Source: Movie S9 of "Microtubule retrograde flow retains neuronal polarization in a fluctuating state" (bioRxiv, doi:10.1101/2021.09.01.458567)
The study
The authors film the microtubule array in neurites of cultured embryonic mouse hippocampal neurons, before and after axon formation, and ask whether and how it moves.

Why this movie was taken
It tests two drugs known from earlier work to make neurons grow several axons. Neurons express tubulin TUBB2a fused to mEos3.2, which 405 nm light converts from green to red; both channels are shown in white. After one day in culture they received DMSO (control), 40 µM para-amino blebbistatin (pa-Blebb) or 6 nM taxol for 20-240 min, then were imaged. Rows: control, pa-Blebb and taxol neurons without an axon; control neuron with an axon. Left: unconverted tubulin, whole cell, with boxes 1 and 2. Right: converted tubulin in those boxes, enlarged. Arrows mark the conversion sites; a white circle marks conversion at 0:00. Printed clock -02:00 to 10:00 min; images every 30 s after conversion. Scale bars (from the matching figure) 20 µm overview, 5 µm zooms.

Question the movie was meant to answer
What happens to the position of the converted tubulin patches over time in each condition, and do the conditions differ?

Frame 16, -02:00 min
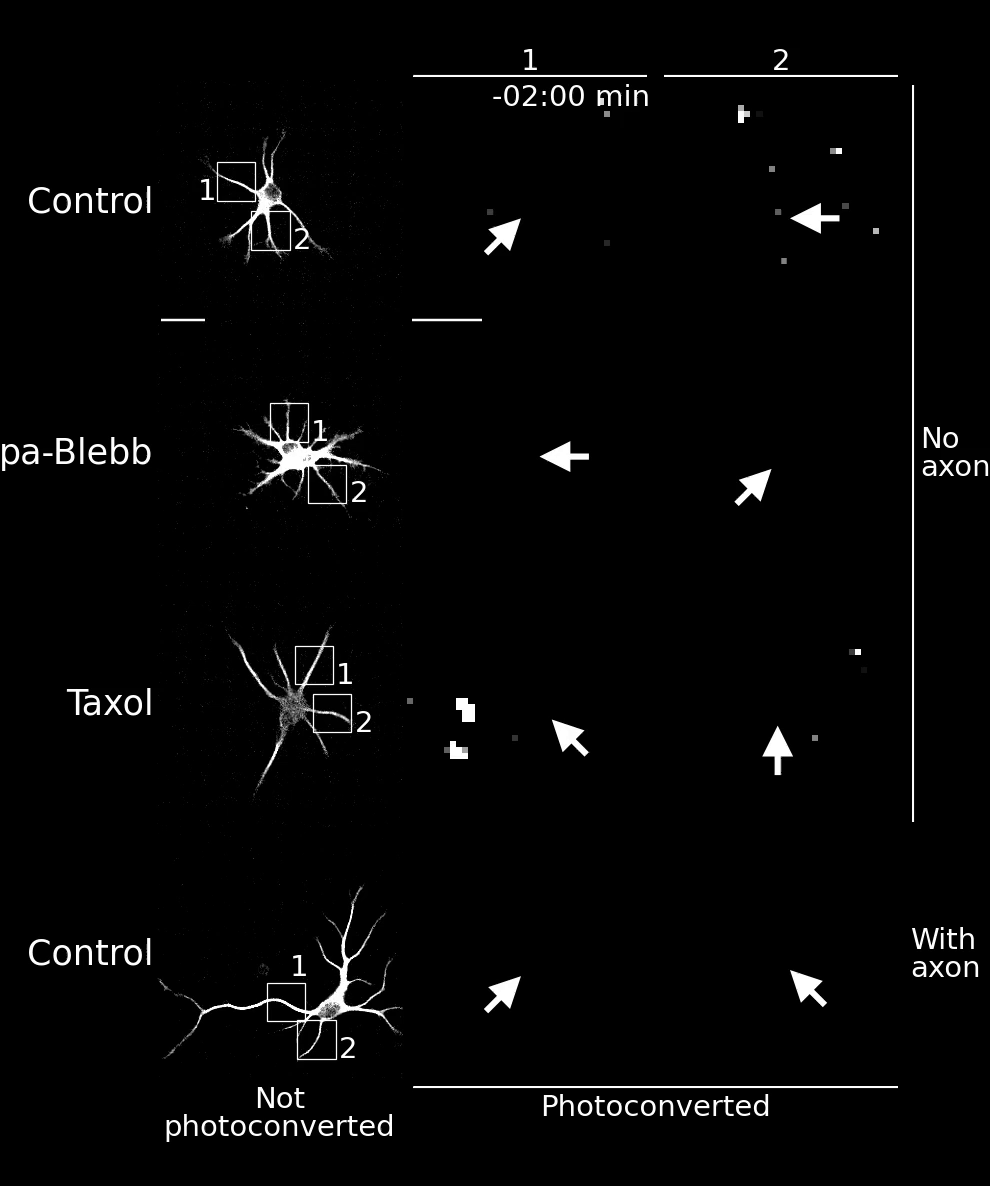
Cultured hippocampal neurons build their neurites around bundles of microtubules, polymers that exchange tubulin with a soluble pool and serve as tracks and structural support. The bundles may also move as a whole: in other work, dynein and kinesins can slide microtubules, while actomyosin can restrain or drag them. The drugs act on different parts of this system. pa-Blebb inhibits myosin II, relaxing actomyosin contractility, and low-dose taxol binds the microtubule lattice and stabilises it.

Local conversion of mEos3.2-TUBB2a will mark a short stretch of the array. Free converted dimers should diffuse away within seconds, leaving mainly tubulin built into polymer. A patch that shifts along the neurite would report array movement, whereas one that fades in place would report turnover.

Three neurons are still unpolarised, each with several neurites of roughly comparable rank. The fourth has committed to one long, distally branched axon, sampled in box 1, with a minor neurite in box 2. The taxol-treated neuron has brighter tubulin in its neurites than in its soma, possibly because more of it is polymerised there, though one cell cannot show this. No array is marked yet: the converted channel holds only scattered background pixels unrelated to neurite shape, so later patches can be attributed to the conversion.

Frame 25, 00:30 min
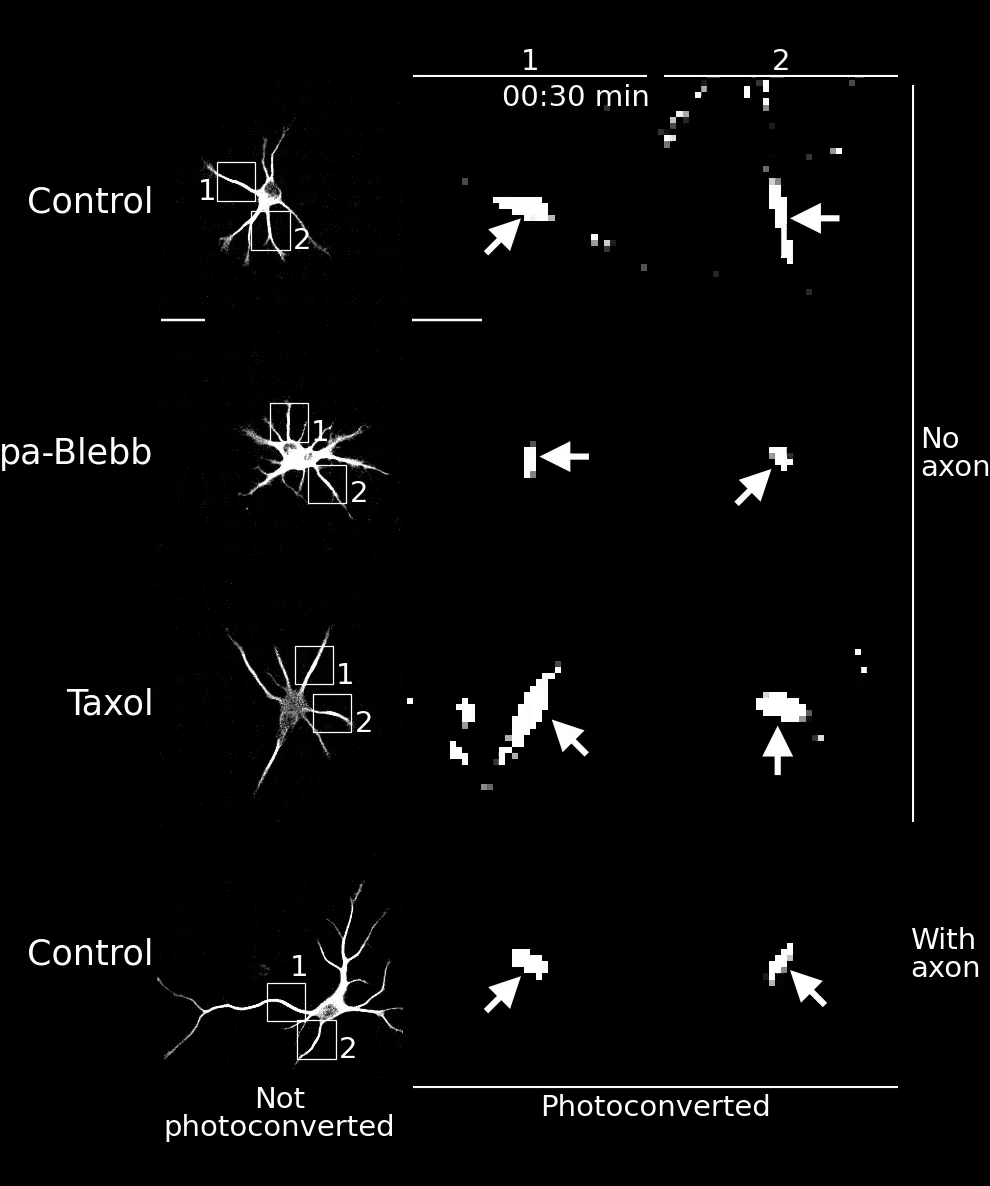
All eight sampled neurites now carry a marked stretch of their microtubule array, a discrete patch of converted TUBB2a beside each arrow and mostly elongated along the neurite. Most of this tubulin is probably in polymer: free dimers diffuse at several µm²/s in other cells and would have spread over 10 µm or more in 30 s, yet these patches are still compact, roughly 2-8 µm long. The control and drug-treated arrays alike therefore hold tubulin on this timescale, as do the axon and the minor neurite of the polarised cell.

The taxol neuron's long patch in box 1 and the small pa-Blebb patches cannot be read as drug effects, because conversion efficiency, tubulin content and display threshold all influence apparent size. Two spots beside taxol patch 1 predate conversion and are not marked array. No movement can be judged yet; these positions are the starting reference, best compared with each neuron's own soma, since the pa-Blebb cell may have shifted slightly.

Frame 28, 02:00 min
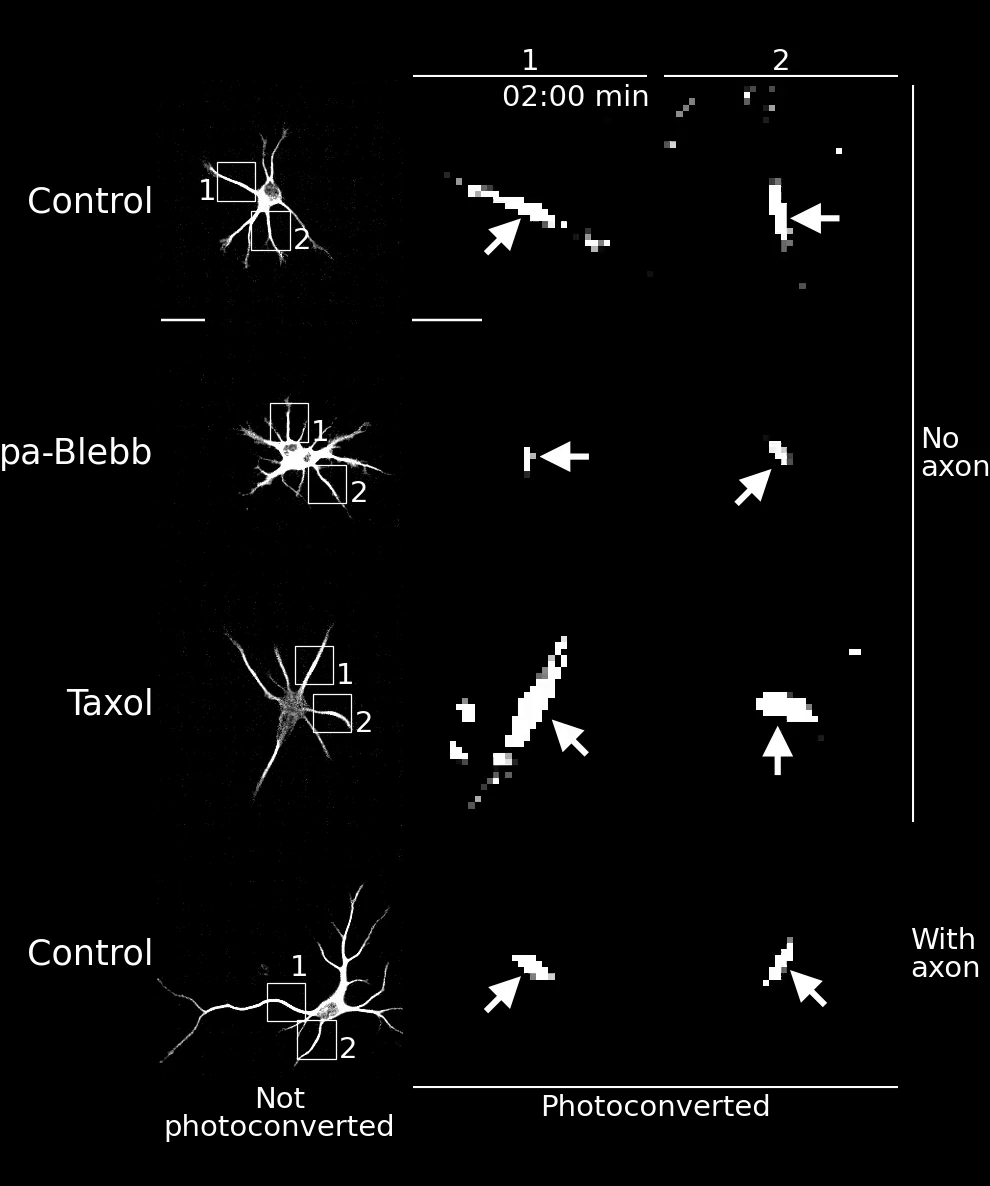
The marked arrays mostly hold their place, and no neurite yet shows clear net transport of its array toward the soma or the tip. Tubulin spreads along two of them. In unpolarised control neurite 1, the patch thins and lengthens, its tip-side end advancing about 2 µm and its soma-side end less than 1 µm. In taxol neurite 1, the broad core stays by the arrow while fainter tubulin extends toward both tip and soma.

Such spreading fits individual microtubules sliding apart, or converted dimers leaving polymer and being reincorporated nearby; a low display threshold could exaggerate either. Whole-array movement should instead carry the core along.

The pa-Blebb, axon and minor-neurite patches thin slightly, perhaps through turnover or bleaching, with end changes of about one pixel (roughly 0.4 µm). A drift of a few tenths of a micrometre per minute would still be hard to resolve, so immobility and drug differences cannot yet be claimed.

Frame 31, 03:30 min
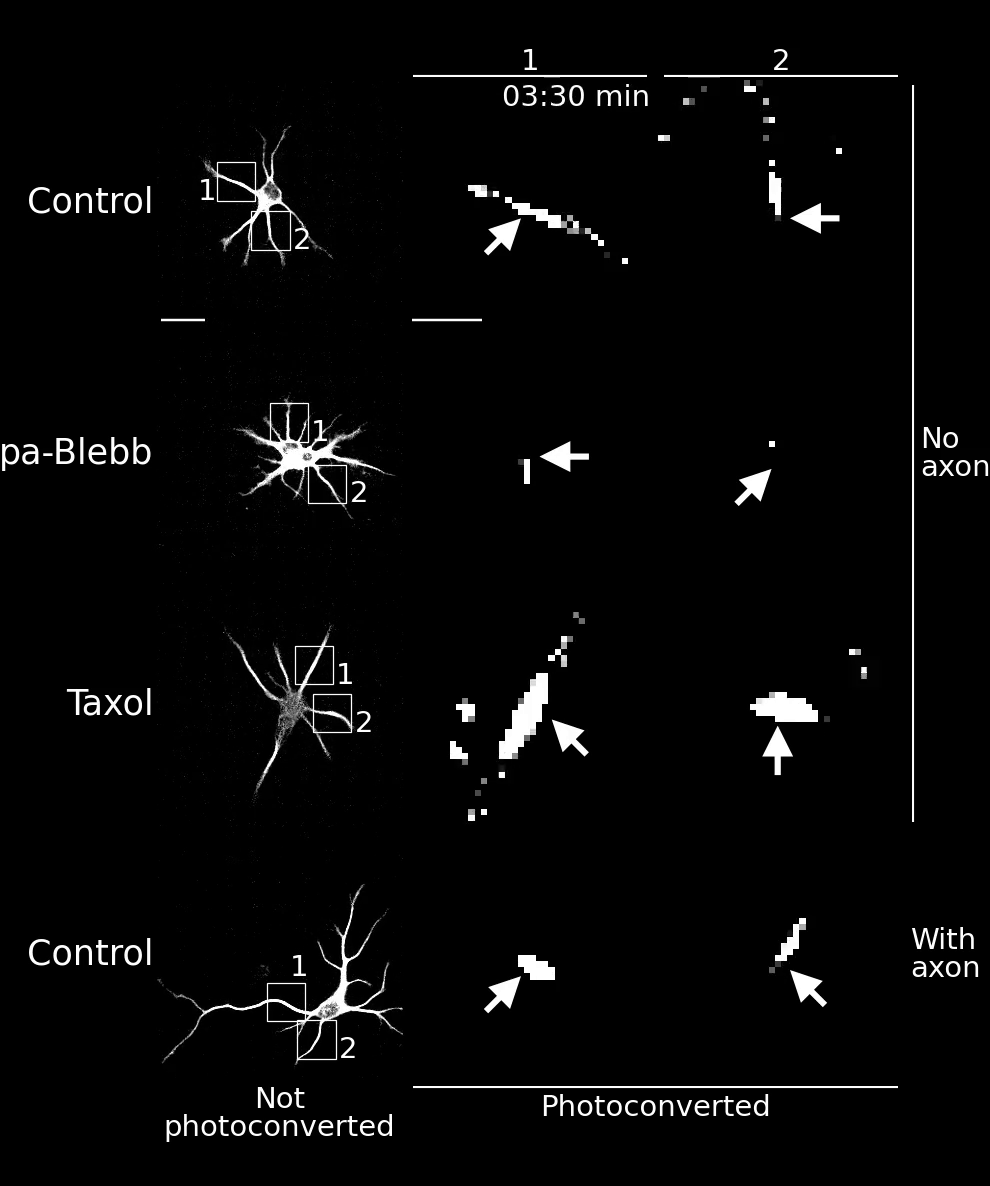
The microtubule array now appears to move toward the soma in some minor neurites, while the axon's array stays put. In unpolarised control neurite 2, the marked stretch shifts progressively, its bulk moving about 2 µm somaward with fainter tubulin ahead of it. In the polarised neuron, the minor-neurite patch moves about 1.5 µm somaward, whereas the axon patch changes by only a fraction of a micrometre. Because both sit in one cell with a stationary soma, cell drift cannot easily explain the contrast. One-sided turnover would erase the trailing end without advancing the leading end, so sliding or pulling of polymer by motors is more likely.

In control neurite 1, the patch breaks up and extends somaward; its earlier tipward advance did not continue.

The drug-treated arrays are less clear. Taxol core 1 and pa-Blebb patch 1 shift somaward by roughly 0.5 µm and taxol patch 2 barely moves. pa-Blebb patch 2 splits at 03:00, its larger part reaching more than 1 µm somaward while the rest stays behind; only a trace remains at 03:30, about 1 µm somaward of the start. With myosin II inhibited, some polymer therefore probably still moves, although the faint signal makes this tentative.

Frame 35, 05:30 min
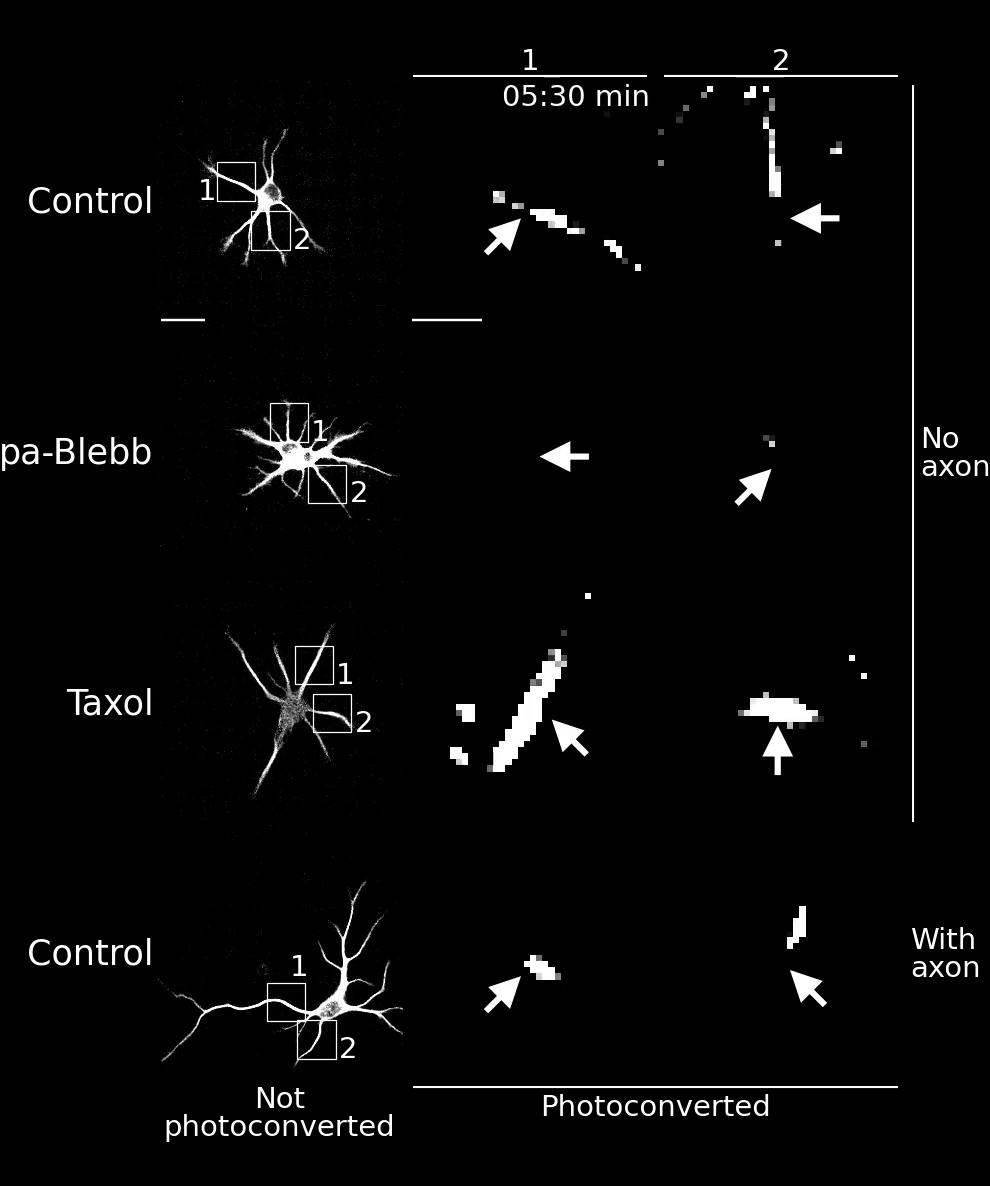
The control neurons keep drawing the microtubule arrays of their minor neurites toward the soma. In the polarised cell, both ends of the minor-neurite patch advance about 1-1.5 µm in two minutes, so it clears its arrow as a unit, while the axon patch shifts by only about 0.4 µm. Over the same time this neurite's tip extends nearly 3 µm by 04:00-04:30 and returns by 05:30, so retraction does not drag the array inward; it probably slides within the neurite, by a motor this assay cannot identify. In unpolarised control neurite 2, the trailing end withdraws about 1.5 µm and fainter tubulin stretches ahead; the core of neurite 1 moves up to 1 µm the same way, though stray tubulin remains tipward.

The taxol arrays behave differently: patch 1 lengthens toward both tip and soma, which weakens the earlier hint of somaward drift in core 1, and patch 2 extends nearly 1 µm somaward while its core hardly moves. pa-Blebb patch 1 drops below detection by 04:30, apart from one very faint point about 1.5 µm somaward at 05:00. Patch 2 persists as a faint trace about 1.3 µm somaward of its start and goes no farther, so with myosin II inhibited the array seems to have moved and then stalled. Turnover, bleaching or threshold could explain the fading.

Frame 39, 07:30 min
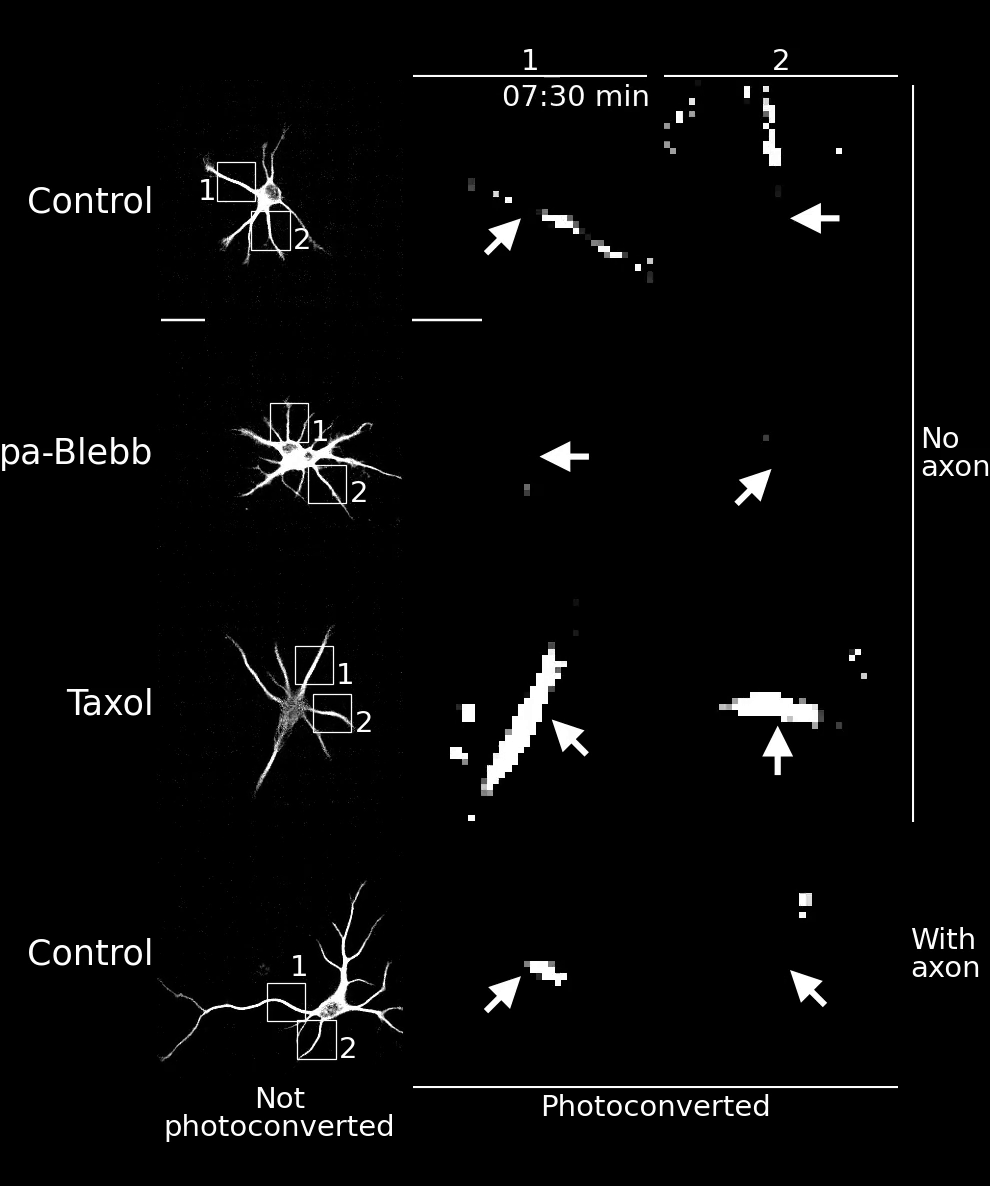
The control neurons continue to move minor-neurite arrays toward the soma. In unpolarised control neurite 2, the trailing end of the marked array retreats about 2 µm in two minutes, while tubulin ahead of it runs to the edge of the box, where some signal was already present before conversion. In the polarised cell, the minor-neurite patch advances about 1 µm at its leading end and 2 µm at its trailing end, so shrinkage by turnover or bleaching now adds to transport. Its neurite tip also withdraws by 2 µm or more, so some contribution from retraction cannot be excluded here. The axon array moves only about 0.3 µm. Control neurite 1 mainly redistributes, feeding tubulin somaward from a thinning core.

Both taxol arrays now lengthen chiefly somaward, by roughly 1-2 µm, while their tip-side ends barely move. A fraction of microtubules may be sliding somaward past others that stay, though local reincorporation remains possible.

Faint converted tubulin persists in the pa-Blebb neurites. Array 2 stays near its stalled position until 06:30, and a trace of array 1 appears at 07:00 and 07:30, by then about 2 µm somaward of the conversion site. Both traces lie along their neurites, so slow somaward movement with myosin II inhibited is likelier than noise, though weakly supported.

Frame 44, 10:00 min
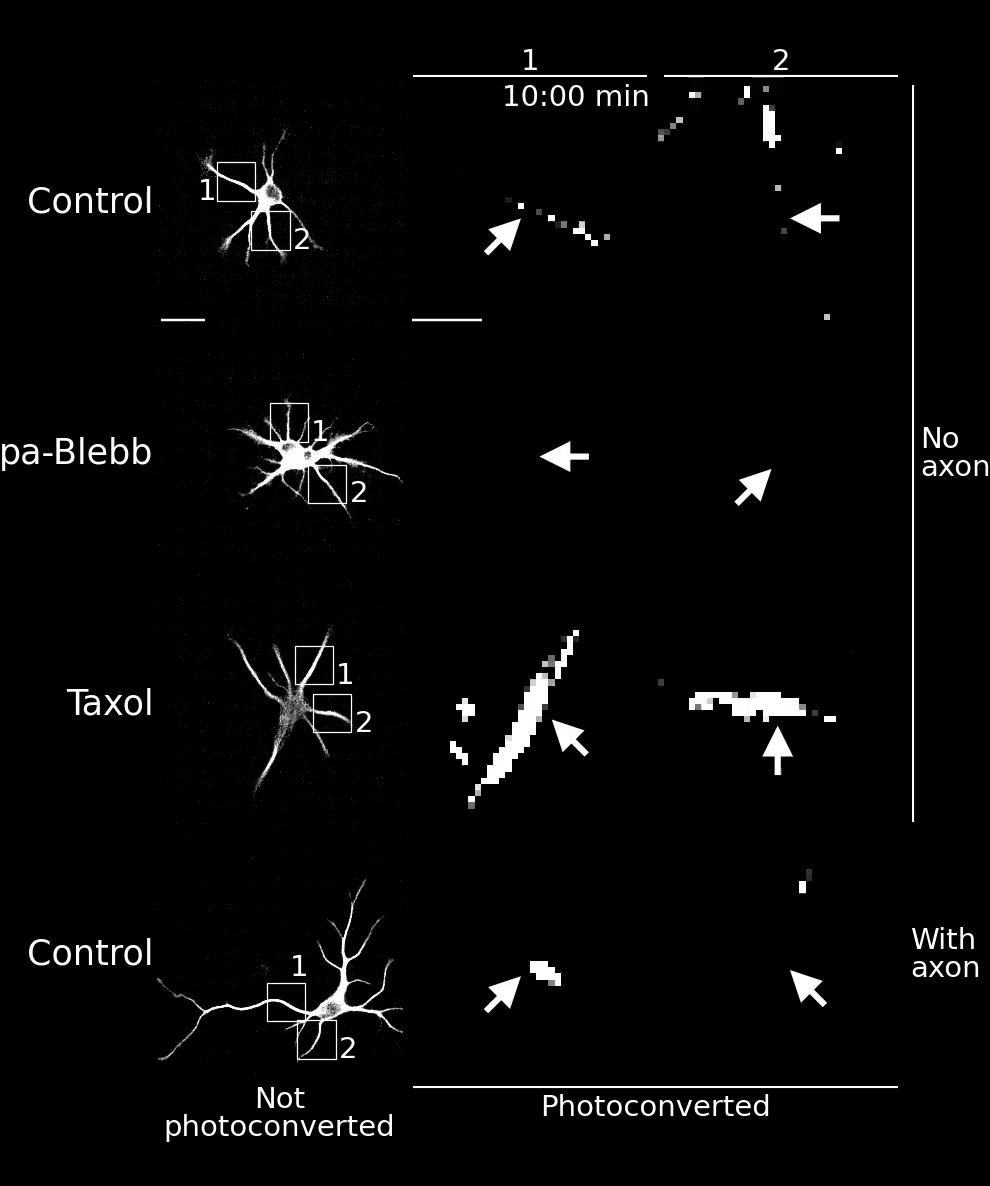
The control neurons keep drawing minor-neurite arrays somaward to the end. In the polarised cell, the marked array moves about another 1.5 µm and ends roughly 6 µm from where it was marked, about 0.6 µm/min on average, while the axon array stays in place. In unpolarised control neurite 2, the trailing end withdraws about 1.5 µm further. Neurite 1's core breaks into faint spots only in the last 30 s, so detection loss may add to turnover.

Taxol array 1 now spreads both ways: thin strands extend about 1 µm tipward and 1.3 µm somaward from a core still beside its arrow. Array 2 extends about 2 µm somaward, while its core shifts less than 1 µm. Probably some microtubules slide while most remain, perhaps because taxol disrupts coordinated transport. Stabilised polymer could explain the lasting signal, but these patches began larger.

The last traces of the pa-Blebb arrays are gone by 08:00, so movement with myosin II inhibited cannot be followed here. With one cell per condition, the contrasts are suggestive.

